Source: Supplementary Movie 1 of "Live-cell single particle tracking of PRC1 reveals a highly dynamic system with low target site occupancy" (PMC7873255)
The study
The authors use genome editing and single particle tracking in live mouse embryonic stem cells to study how Polycomb repressive complex 1 (PRC1), a chromatin-based gene repressor, engages with chromatin.

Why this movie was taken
It is an example of the fast tracking data for RING1B, a core subunit used as a proxy for PRC1. Both copies of the endogenous Ring1b gene carry a HaloTag; no treatment is mentioned. The tag is labelled with the photoactivatable dye PA-Halo-JF549, and 405 nm light is kept low so that few molecules fluoresce at once, while 561 nm light excites them. Signal can be lost through photobleaching or movement out of focus. Single grey channel, one panel, HILO (inclined light sheet) illumination, 15 ms exposures at about 67 Hz. The view is cropped to a region containing cells and shortened to 2000 frames, half the usual length; the printed clock runs from 0.00 to 30.90 s. Nuclei are not outlined or labelled. Scale bar 5 µm.

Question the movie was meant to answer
How do individual RING1B molecules behave over time in live cells?

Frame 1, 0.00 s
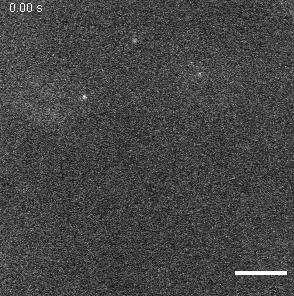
PRC1 is a gene-repressing complex in the nuclei of these mouse embryonic stem cells, and RING1B is its main catalytic subunit. From other work, RING1B pairs with a PCGF protein to place ubiquitin on histone H2A at lysine 119, helping keep developmental genes silent. Accessory subunits bring it to chromatin, for example CBX proteins that read H3K27me3 or KDM2B that recognises unmethylated CpG islands. Each complex should alternate between diffusing through the nucleus and binding chromatin, and the movie tests how individual molecules divide their time between the two. Because both Ring1b alleles carry the HaloTag, the tracked protein is the cell's own, at roughly its natural level.

Only about three RING1B molecules are clearly detectable now, one compact and bright and two fainter, so nearly all of the RING1B pool is dark because its dye has not been activated. The compact molecule barely moved during the 15 ms exposure, as a chromatin-bound one would; the fainter two may be moving or slightly out of focus. One frame cannot settle this, since binding has to be judged from displacement across frames. The field, about 28 µm wide, could hold several nuclei, but their borders cannot be drawn from so few molecules.

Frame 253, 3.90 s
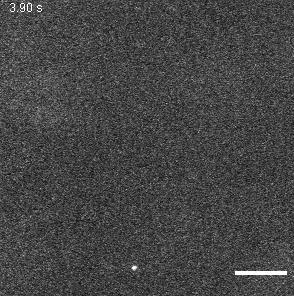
Over these 3.9 s the cells revealed their RING1B only a few molecules at a time, and several of them already behaved as if held on chromatin. Of the three molecules shining at 0.62 s, one kept within about 0.1 µm of its place for at least 0.7 s, until 1.24 s. Another then held just as tightly for about 1.1 s, from 1.36 to 2.48 s, visible at every 0.06 s step. Free diffusion would have carried it micrometres away, so slow-moving chromatin was probably holding it. Its signal came on and went off within about 0.06 s each, as expected for one dye molecule that is activated and then bleaches, although release could also end it. A third wandered within about 0.5 µm from 2.17 to 2.79 s, a looser behaviour.

Other molecules were mobile: the brightest at 1.98 s had shifted about 1 µm by 2.04 s and was then gone. Almost nothing was clear from 3.1 to 3.5 s, probably by chance of activation.

The bright molecule now has stayed within about 0.2 µm since 3.59 s. It lies about 0.6 µm from one seen briefly near 2 s, but the site was dark in between, so it is probably a different molecule, although dye blinking is possible.

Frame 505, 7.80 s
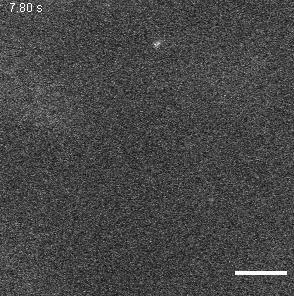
At least one RING1B molecule now behaves as if stably bound to chromatin. A compact molecule appeared by 4.83 s and was visible at every 0.06 s step until 6.87 s, always within about 0.1 to 0.2 µm of one slowly shifting place. Free diffusion should have carried it micrometres away or out of focus over those 2 s, so PRC1 was probably held on slow-moving chromatin. Such an unbroken signal makes replacement by another molecule unlikely, though very brief release and rebinding cannot be excluded. The signal then ended within about 0.06 s, through bleaching or unbinding, so 2 s is a minimum stay and not a measured binding time.

A blurred source also stayed within about 0.5 µm from 5.1 to 6.1 s, perhaps another bound molecule above or below focus. A second compact one held within about 0.3 µm from 5.45 to 6.13 s. Others were mobile: one moved about 0.9 µm between 4.46 and 4.58 s and then vanished. The molecule visible now is dimmer and more spread out, so it may be diffusing during the exposure or slightly defocused.

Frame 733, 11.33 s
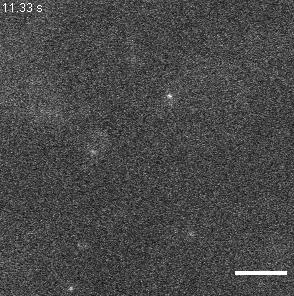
Mobile RING1B molecules fill most of this interval. From 7.74 to about 8.8 s a bright signal was visible in most 0.06 s steps, yet it ranged over about 3 µm in jumps of up to 1.5 µm, and looked stretched at 8.42 s as if it moved during the 15 ms exposure. One molecule could do this by diffusing and repeatedly passing through focus, although several in turn are possible. Another shifted about 2 µm, mostly one way, from 8.79 to 9.5 s. Compact molecules at 8.98 s stayed near their sites for no more than about 0.1 s. This fits a PRC1 pool that samples chromatin, often without lasting binding, and it is movement that was seen, not only loss by bleaching.

Holding returns at the end. The brightest molecule now has stayed within about 0.1 µm since 10.89 s, as expected on chromatin.

About five are detectable now, against one at 7.80 s; random photoactivation can explain this without any change in RING1B amount. One compact molecule lies beside a broad patch, probably another molecule out of focus. The steady haze to one side may be cell autofluorescence or out-of-focus dye, and does not outline a nucleus.

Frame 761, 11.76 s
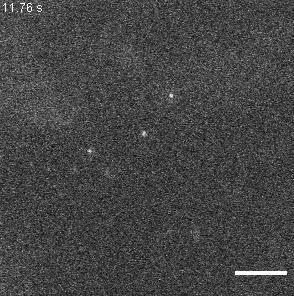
Several RING1B molecules are probably held on chromatin at once. Over 0.43 s, the brightest stayed within about 0.2 µm of its starting point and remained visible in every view. Another crept about 0.35 µm the opposite way, so whole-sample drift cannot explain both; slow chromatin motion probably contributed. A third held its site while sharpening and then fading to a blur by 11.76 s, as if leaving focus, although bleaching and replacement are possible. One more faded in place by 11.64 s.

Others differ. A second signal about 0.7 µm from the brightest molecule changed sides, moving about 0.9 µm between 11.39 and 11.45 s, then was gone by 11.64 s. One blurred source jumped 0.4–1.0 µm between views, suggesting looser, mobile behaviour. The broad patch disappeared by 11.46 s, and a new molecule appeared only at 11.76 s.

Held and mobile PRC1 therefore coexist within the same half second. Yet compact, slow molecules are also easiest to see, so these frames cannot give the bound fraction.

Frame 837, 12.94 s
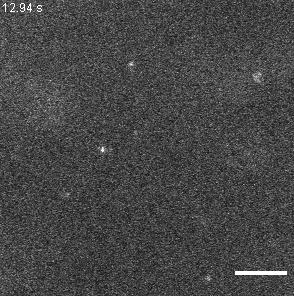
RING1B's behaviour here falls between firm chromatin binding and free diffusion. One molecule, already visible before 11.33 s, appears at every 0.06 s step over these 1.18 s. It first wandered within about 0.5 µm, then shifted mostly one way after 12.38 s, ending about 1.2 µm from its start, with no single step above about 0.4 µm. That is slower than free diffusion predicts, but more than chromatin motion alone usually produces, and the small unbroken steps make replacement unlikely. RING1B may have alternated between brief binding and short excursions; movement of the whole nucleus could also contribute. Its fluctuating brightness probably reflects motion through focus or dye flicker.

Other molecules were less restrained. Of the other two bright ones present at 11.76 s, one had been held since 10.89 s and ended abruptly by 11.82 s, through bleaching or release. The other jumped about 1.1 µm between 11.82 and 11.88 s, and signals within about 2 µm of its start came and went until 12.94 s. A further molecule stayed within about 0.3 µm from 12.14 to 12.38 s, shifted about 0.8 µm by 12.50 s and soon disappeared, as if briefly bound and then released.

The several binding events seen at 11.76 s were therefore not all lasting, although bleaching could have ended some.

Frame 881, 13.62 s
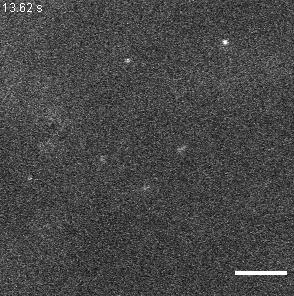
The RING1B molecule that had been wandering now settles, showing chromatin-like holding after looser motion. It stayed within about 0.3 µm from 12.94 to 13.31 s, as chromatin-bound PRC1 would, after being visible at every 0.06 s step since 11.14 s, about 2.2 s in all. A broader signal lay slightly to one side at 13.37 s and farther off at 13.50 s, so the molecule may have been released or left focus, although bleaching and replacement by a neighbour are equally possible.

Another molecule appeared at 13.12 s and kept within about 0.4 µm through 13.62 s while dimming and recovering. That fits binding with motion in depth or dye flicker, so a dim view need not mean release.

A third signal was blurred and wandering until 13.25 s, shifted about 0.7 µm, then remained compact within about 0.15 µm from 13.31 to 13.62 s. If it is one molecule, chromatin may have captured it after a short excursion. Elsewhere, a changing blur shifted by 1–2 µm in some views, suggesting diffusing RING1B or different molecules. The brightest molecule now was not visible at 13.50 s.

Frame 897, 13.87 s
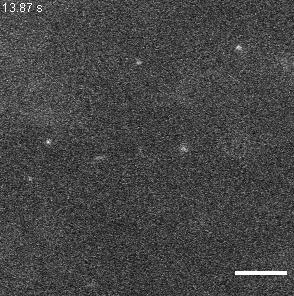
RING1B molecules are showing firm holding, slow wandering and freer movement at once. Of the two compact molecules that appeared held at 13.62 s, one stayed within about 0.2 µm while its brightness fluctuated, supporting chromatin binding. The other was dark at 13.68 s; a signal 0.6 µm away at 13.75 s ended about 1.1 µm from its site, so it was probably released, although replacement is possible.

The brightest molecule shifted about 1.4 µm in 0.25 s, in uneven steps, while others stayed put. That rules out whole-sample drift and is too fast for chromatin motion. Its mostly compact image shows that a slowly diffusing molecule can also look sharp in 15 ms, so compactness alone does not show binding.

Another signal jumped 0.8–1.5 µm between several views and is now a streak, as expected for a diffusing molecule. Conversely, a blurred source sharpened by 13.81 s and held its place, perhaps chromatin capture or simply entry into focus.

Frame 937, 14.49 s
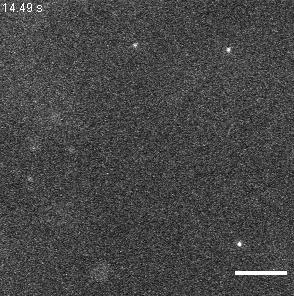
Chromatin holding is now clearest in two RING1B molecules, and a third shows how a hold may end. One compact molecule kept within about 0.1 µm of its site for the full 0.62 s. Another lay about 1.7 µm away at 13.87 s, then stayed just as tightly in place from 13.99 to 14.49 s. If it is one molecule, PRC1 may have moved freely and then been captured, although replacement is possible.

The third was sharp and still until 13.99 s, then a blur appeared beside its site by 14.06 s and wandered about 1.5 µm away, suggesting release into slower, partly defocused motion.

The brightest earlier molecule kept wandering within about 1 µm, fading at 14.37 s before a sharp signal reappeared nearby, so dimming need not mean loss. The streaked one became a shifting blur, as expected for diffusion. A softly focused molecule held its site until 14.30 s and then vanished, through bleaching, release or defocus. The brightest molecule now has only just appeared, so its state is unknown.

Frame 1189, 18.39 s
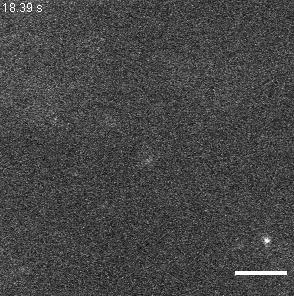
Firm RING1B holding lasts longest in one sharp molecule, while a fainter source shows a slower kind of motion. Of the three sharp molecules at 14.49 s, one kept within about 0.1 µm until 15.35 s, completing about 1.4 s at one place, as expected for PRC1 held on chromatin. Its signal then ended within about 0.06 s, by bleaching or release. The other two were last seen at about 14.6 s.

A faint compact source crept about 1 µm mostly one way between 16.8 and 18.39 s, in steps too small for free diffusion. Bound RING1B carried by moving chromatin, or slow movement with repeated brief contacts, would fit. A second weak source, near the edge of the view, has been present since about 16.7 s without following that path, so whole-sample drift does not explain the creep.

Few sharp, bright molecules showed at 17.09–17.71 s, probably chance sparse activation rather than less PRC1 or less binding. One weak patch in the haze has kept its site since the movie began, which a photoactivated molecule is unlikely to do, so it is probably autofluorescence. The bright molecule now has only just appeared, so its state is unknown.

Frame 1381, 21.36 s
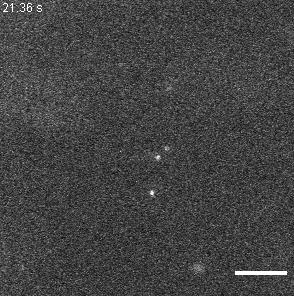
RING1B now shows its longest apparent hold: a faint source near the edge of the view is visible throughout 18.39 to 21.36 s, within about 0.2 µm of one place. It was already there from about 16.7 s, so it has lasted about 4.7 s. PRC1 retained on chromatin would fit, but repeated rebinding or a stable contaminant remains possible. Sharper molecules kept their sites for shorter times: one from 18.82 to 19.62 s, another within about 0.1 µm from 19.07 to 19.75 s, and a third from 19.93 to 20.67 s.

Elsewhere, holding follows movement. A very bright molecule shifted about 1.5 µm between 19.75 and 20.06 s, seen at each 0.06 s step, then stayed within about 0.3 µm until 20.49 s and vanished. Capture after an excursion is the simplest reading. A dimmer signal that appeared 0.5 µm away at 20.67 s and still holds is probably a different molecule. Another bright one has wandered over more than a micrometre since 20.24 s without settling.

The molecule that was bright at 18.39 s moved about 1 µm by 18.57 s and was gone, as a mobile one would be. The two neighbours now 1.2 µm apart may be separate RING1B molecules in one nucleus.

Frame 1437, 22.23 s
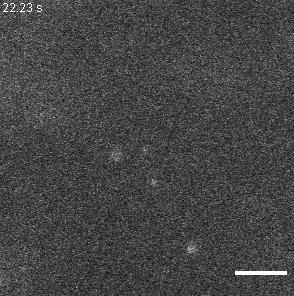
RING1B molecules side by side are again in different states, and the firm holds loosen or end. One of the two neighbours stayed within about 0.1 µm from 21.36 to 21.73 s, as expected on chromatin; faint signals 0.4 µm away at 21.80 s, then 0.3 µm farther, suggest release into slow movement, if they are the same molecule. By 21.49 s its partner and the brightest molecule had each shifted about 0.5 µm in different directions, more than chromatin usually moves in 0.13 s, suggesting weak or interrupted contact.

Another molecule appeared between them at 21.42 s and can be followed at nearly every 0.06 s step until now, wandering within about 1 µm while it brightens and dims. This may be PRC1 repeatedly sampling one neighbourhood while moving in and out of focus; the short steps make replacement less likely.

The long-held faint source near the edge stays in place throughout, dimmer but not lost, extending that apparent hold to about 5.5 s. A molecule first seen at 22.04 s has since moved about 0.9 µm and blurred, consistent with diffusion.

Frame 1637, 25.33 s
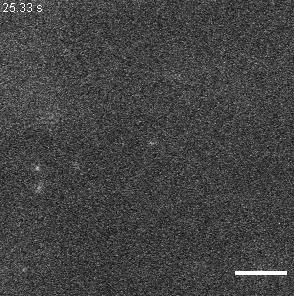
RING1B molecules again span lasting holds and looser motion. The clearest hold is a blurred source that stays within about 0.4 µm, little more than the uncertainty in locating it, from 22.2 to 24.8 s, then ends within about 0.1 s. This suggests PRC1 retained on chromatin outside the focal plane for about 2.6 s. Blur therefore need not mean diffusion. The weak source near the edge is the one already followed since 16.7 s; it stays within about 0.2 µm throughout, bringing its apparent hold to about 8.6 s.

The brightest molecule wanders about 0.8 µm from 22.59 to 23.09 s, then stays within about 0.3 µm from 23.15 to 23.65 s before dimming. Slow movement followed by chromatin capture would fit, since its steps are short and nearly every one is seen. Another, first clear at 23.52 s, stays within about 1 µm for 1.3 s, shifting, dimming and recovering; PRC1 sampling local chromatin is a fair guess. A further molecule holds within about 0.1 µm from 24.70 to 25.19 s. The two neighbours now about 2 µm apart differ in history: one has been near its place since 25.07 s, while the other was seen first only at about 25.3 s.

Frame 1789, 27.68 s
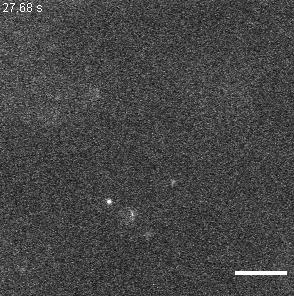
Some RING1B molecules wander or are replaced here, while others hold their place out of focus. Of the two neighbours, one left its site within 0.1 s, and the other stayed in a neighbourhood about 0.8 µm across until 26.25 s, visible in most 0.06 s steps, before it was lost. The weak edge source did not move, so this is not whole-sample drift; slow movement with brief chromatin contacts would fit. Two molecules about 1.4 µm apart also held side by side for about 0.4 s each, between 25.4 and 26.0 s.

A broad, ring-like source appeared at about 26.5 s and stayed within about 0.8 µm through 27.68 s, perhaps PRC1 held on chromatin above or below focus. The sharp point now on it may be a second molecule. A weaker neighbour kept within about 0.1 µm for most of 27.24–27.68 s, consistent with a brief hold.

A molecule sharp at 26.87 s was dark at 27.31 s, then a signal returned 0.3 µm away, through blinking, rebinding or replacement. The edge source has now lasted about 11 s: stable binding is possible, but so long a signal also raises the case for something other than RING1B. The brightest molecule appeared at 27.61 s and has already moved about 0.9 µm, so it is probably mobile.

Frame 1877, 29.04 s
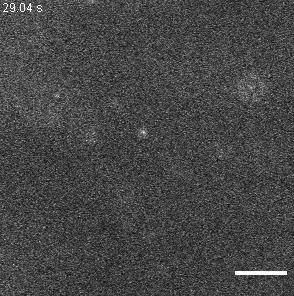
The longest apparent hold ends here. The weak source near the edge, in place since about 16.7 s, was lost within about 0.1 s at 28.3 s, after some 11.6 s. So abrupt an end fits one emitter bleaching or leaving, such as a stably bound RING1B, better than diffuse autofluorescence, but it does not prove that the source was RING1B.

Other out-of-focus molecules keep their places while sharper ones disappear. The broad source seen since 26.5 s stayed within about 0.8 µm until 28.6 s and was indistinct by 28.79 s; about 2 s near one place fits PRC1 on chromatin away from the focal plane. The sharp point on it was gone by 27.93 s, so it was probably a second molecule. The brightest molecule vanished then too, through bleaching, release or defocus. A faint point kept within about 0.2 µm from 27.8 s until now, and another blur has kept its place since 28.4 s.

The weaker neighbour's site was dark from 27.93 to 28.36 s, then lit again within about 0.4 µm from 28.47 to 28.97 s. Blinking, motion in depth, rebinding or another molecule binding there could explain this.

The bright molecule now became clear only at 28.97 s, too recently to call it held. The large patch far from it is new, probably a strongly defocused molecule of unknown state.

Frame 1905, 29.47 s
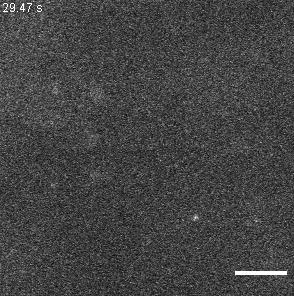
Short-lived visits and mobile RING1B dominate here, beside one lasting out-of-focus hold. The bright molecule of 29.04 s, clear for only about 0.1 s, was gone by 29.10 s, as was the large defocused patch. Release and escape from focus would fit, and so would bleaching.

The blur seen since 28.4 s instead stayed within about 0.5 µm throughout, consistent with PRC1 on chromatin outside the focal plane for about 1 s. A faint point a few micrometres away, still until now, crept about 0.4 µm mostly one way while that blur stayed put, so whole-sample drift does not explain it. Slow diffusion with brief chromatin contacts, or local chromatin motion, might.

Elsewhere, a molecule apparently shifted about a micrometre between views about 0.06 s apart and then vanished, and another blur moved about 0.8 µm, then faded; both fit diffusing RING1B, though replacement is possible. The sharpest molecule appeared only at 29.35 s. The bright one now has kept its site since 29.41 s, too briefly to establish stable binding.

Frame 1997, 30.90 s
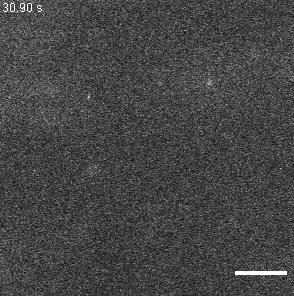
RING1B ends the movie as it behaved throughout, with mobile molecules beside others that settle. The bright molecule at 29.47 s held within about 0.2 µm until 29.65 s and had left its site by 29.72 s, and the lasting out-of-focus hold was gone by about 29.8 s, through release, further defocus or bleaching.

Two molecules were stretched at 30.40 s, as if moving during the 15 ms exposure. One had moved about 1.6 µm in 0.18 s and was gone by 30.65 s, as expected for diffusion. The other shifted about 1 µm in short successive steps and then stayed within about 0.2 µm from 30.65 to 30.90 s, as if captured by chromatin; the unbroken steps make replacement less likely. A blurred source shifted 0.6 µm, then also held to 30.90 s, where capture is again possible.

One neighbourhood about 1.4 µm across showed a signal at most steps from 29.77 s, alternately sharp and faint, and still does. PRC1 repeatedly sampling local chromatin would fit, as would successive molecules.

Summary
PRC1 represses genes from chromatin, so each complex must find sites, bind and leave. In these mouse stem cells, sparse photoactivation exposed only a few endogenous RING1B molecules at a time. Most of the pool stayed dark, so changing spot numbers do not report changing PRC1 amounts. Some molecules behaved as if held on chromatin: compact ones stayed within about 0.1 to 0.2 µm for 1.1 s (1.36–2.48 s), 2.0 s (4.83–6.87 s) and 1.4 s (13.99–15.35 s), each ending abruptly by bleaching or release. Out of focus, sources kept their places for 2 to 2.6 s (22.2–24.8 and 26.5–28.6 s). Others moved more than chromatin normally does: one bright molecule shifted 1.4 µm from 13.62 to 13.87 s while others stayed put, and others looked stretched at 8.42 and 30.40 s. One sequence suggests a whole cycle: a molecule held until 13.62 s, moved over a micrometre, then held again from 13.99 s, though replacement could mimic it. A bright molecule likewise moved 1.5 µm and then held (19.75–20.49 s). No lasting trend appeared: the same mixture was present to 30.90 s.

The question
The movie answers this in part. Individual RING1B molecules are heterogeneous: some hold one place for fractions of a second to seconds, some wander slowly, and others jump a micrometre or disappear. The study's companion movies place this between two references. Of the displacements linked over 0.06 s, about 55% were 0.2 µm or less for RING1B, against about 79% for the histone H2B and 23% for HaloTag with a nuclear localisation signal; steps above 0.5 µm were about 17%, 6% and 51%. This is one movie of each, and linking misses the fastest molecules, so it ranks the proteins without giving bound fractions. Residence times are not available either, because bleaching, defocus and release all end a signal. The study's 2 Hz RING1B movie shows some spots that keep their place for 10 s or more, so the short holds here are at least partly limited by bleaching and focus. Other work found both brief and longer binding for the PRC1 subunit CBX7 in these cells, about 0.8 and 7 s (PMC5056789).

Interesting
1. RING1B may have an intermediate, slow-moving state. One molecule was followed for 2.2 s (11.14–13.31 s) as it wandered, crept over a micrometre and settled. Tracking of CBX proteins also found an intermediate class, read as non-specific chromatin contact or confined movement (PMC5056789). Confidence is moderate for the motion, low for the cause. Compare step sizes and turning angles with H2B-HaloTag and freely diffusing HaloTag, then in cells lacking H3K27me3 or individual PCGF or CBX subunits.

2. Molecules lingered within neighbourhoods about 1 µm across without holding still (21.42–22.41, 23.52–24.82 and 29.77–30.90 s). Local retention, for example in a Polycomb body, could help PRC1 find targets again. Confidence is low, since successive molecules could look alike. Track RING1B beside a second-colour Polycomb-body marker and test whether returns exceed chance.

3. One faint source stayed within about 0.2 µm from about 16.7 to 28.3 s, some 11.6 s, and ended in a single step. A stably bound RING1B in dimmer light, and so bleaching more slowly, would fit. Confidence is low: the movie of HaloTag with a nuclear localisation signal also has a faint fixed source that lasts for seconds. Image cells without dye, then measure bleaching-corrected binding with long exposures, using H2B as control.

